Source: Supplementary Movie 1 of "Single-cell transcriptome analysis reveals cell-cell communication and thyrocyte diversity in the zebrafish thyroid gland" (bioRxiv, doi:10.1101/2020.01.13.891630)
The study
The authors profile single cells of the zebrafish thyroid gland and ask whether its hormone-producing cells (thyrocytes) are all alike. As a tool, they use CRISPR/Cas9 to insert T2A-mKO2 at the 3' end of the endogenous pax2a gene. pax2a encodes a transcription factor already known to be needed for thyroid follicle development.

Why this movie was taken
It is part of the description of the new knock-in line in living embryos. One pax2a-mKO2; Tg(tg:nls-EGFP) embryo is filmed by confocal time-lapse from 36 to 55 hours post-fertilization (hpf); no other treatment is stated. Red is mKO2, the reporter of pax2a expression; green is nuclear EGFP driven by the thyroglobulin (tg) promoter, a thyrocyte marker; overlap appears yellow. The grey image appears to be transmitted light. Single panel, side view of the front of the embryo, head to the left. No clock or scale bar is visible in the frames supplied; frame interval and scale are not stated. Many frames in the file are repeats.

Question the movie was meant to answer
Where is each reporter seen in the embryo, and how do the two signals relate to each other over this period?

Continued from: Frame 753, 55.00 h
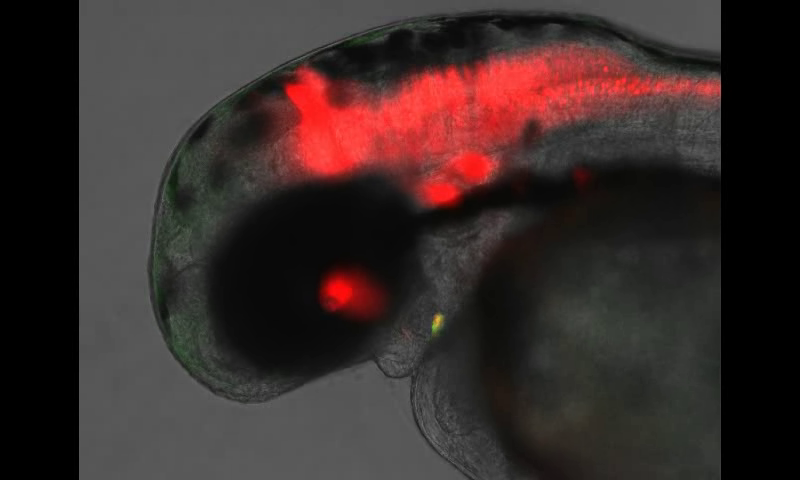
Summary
The thyroid forms from pharyngeal endoderm, whose precursors need Pax2a before they make thyroglobulin. At 36 h the primordium is already one tiny spot carrying mKO2 and tg-driven EGFP beside the heart outflow region. Both reporters jump between about 37.5 and 38 h, too fast for accumulation, so the cells probably emerge from behind the pigmented eye. Both then climb gradually to about 41 h. From 41 to about 45 h peak mKO2 falls by roughly a third while total EGFP is largely maintained, and the balance shifts from mKO2 toward parity by about 46 h. The group stays small while it settles toward the heart, probably carried by growing pharyngeal tissue, as a presumed lower jaw swells out ventral to it from about 43 h. It is compact at 45 h, crescent-shaped near 47.6 h, an upright strand by 50–52 h and a short oval at 55 h. No lumen or clear gain in cells is resolved; the first follicle cell is reported by about 55 h (PMC8213386).

Elsewhere, pax2a serves other organs. The midbrain–hindbrain boundary, hindbrain, spinal cord and central eye domains persist. The ventral eye streak is lost by about 42 h, the otic domain resolves into two patches by about 50 h, and a presumed pronephric point appears near 41 h, shifts headward and dims after about 52.5 h.

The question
The movie answers this partly. It clearly shows where each reporter lies: mKO2 marks brain, spinal cord, ear, eye, presumed pronephros and thyroid, whereas distinct tg-driven EGFP is confined to the thyroid, discounting probable surface autofluorescence. The two overlap there from 36.00 h through 41.10, 45.25, 52.37 and 55.00 h, while an adjacent mKO2 patch never clearly gains EGFP. Pax2a activity therefore accompanies tg expression but is not sufficient for it. Over time EGFP catches up: its ratio to mKO2 rises by about two thirds between 36 and 46 h and then levels off.

Which reporter starts first is not shown, because both are present at 36 h. Cell-by-cell overlap is unresolved, and stable mKO2 cannot prove continuing pax2a transcription. Ratio changes are also sensitive to depth, focus and eye pigment, and an imaging change near 45 h dims several signals together.

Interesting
An mKO2 patch on the thyroid's eye-facing side separates from the core, moves ventrally and slightly headward with the presumed jaw, and fades (41.10–55.00 h) without clear EGFP. Its distance from the core triples. Pax2a-positive endoderm is known to be larger than the committed thyroid pool (PMC10214844), so it could be precursors that do not activate tg, or jaw or mouth-floor tissue. I am fairly confident it is separate, but not of its identity. Photoconversion tracing with nkx2.4b or tg in situ staining would test this.

The thyrocytes keep mKO2 stronger dorsally and EGFP ventrally from about 48 to 55 h, suggesting unequal pax2a and tg activity between cells. The pattern is persistent, but confidence in its cause is low, since nuclear and cell-wide labels differ and depth overlaps. High-resolution stacks with a nuclear counterstain and single-molecule RNA in situ hybridization would separate these.

The otic domain divides into two rounded patches (41.10–52.37 h), perhaps as maculae separate through cell movement or pax2a loss between them. The division is clear, but its cause is unknown. Cell tracking with a hair-cell marker and pax2a in situ staining could distinguish them.

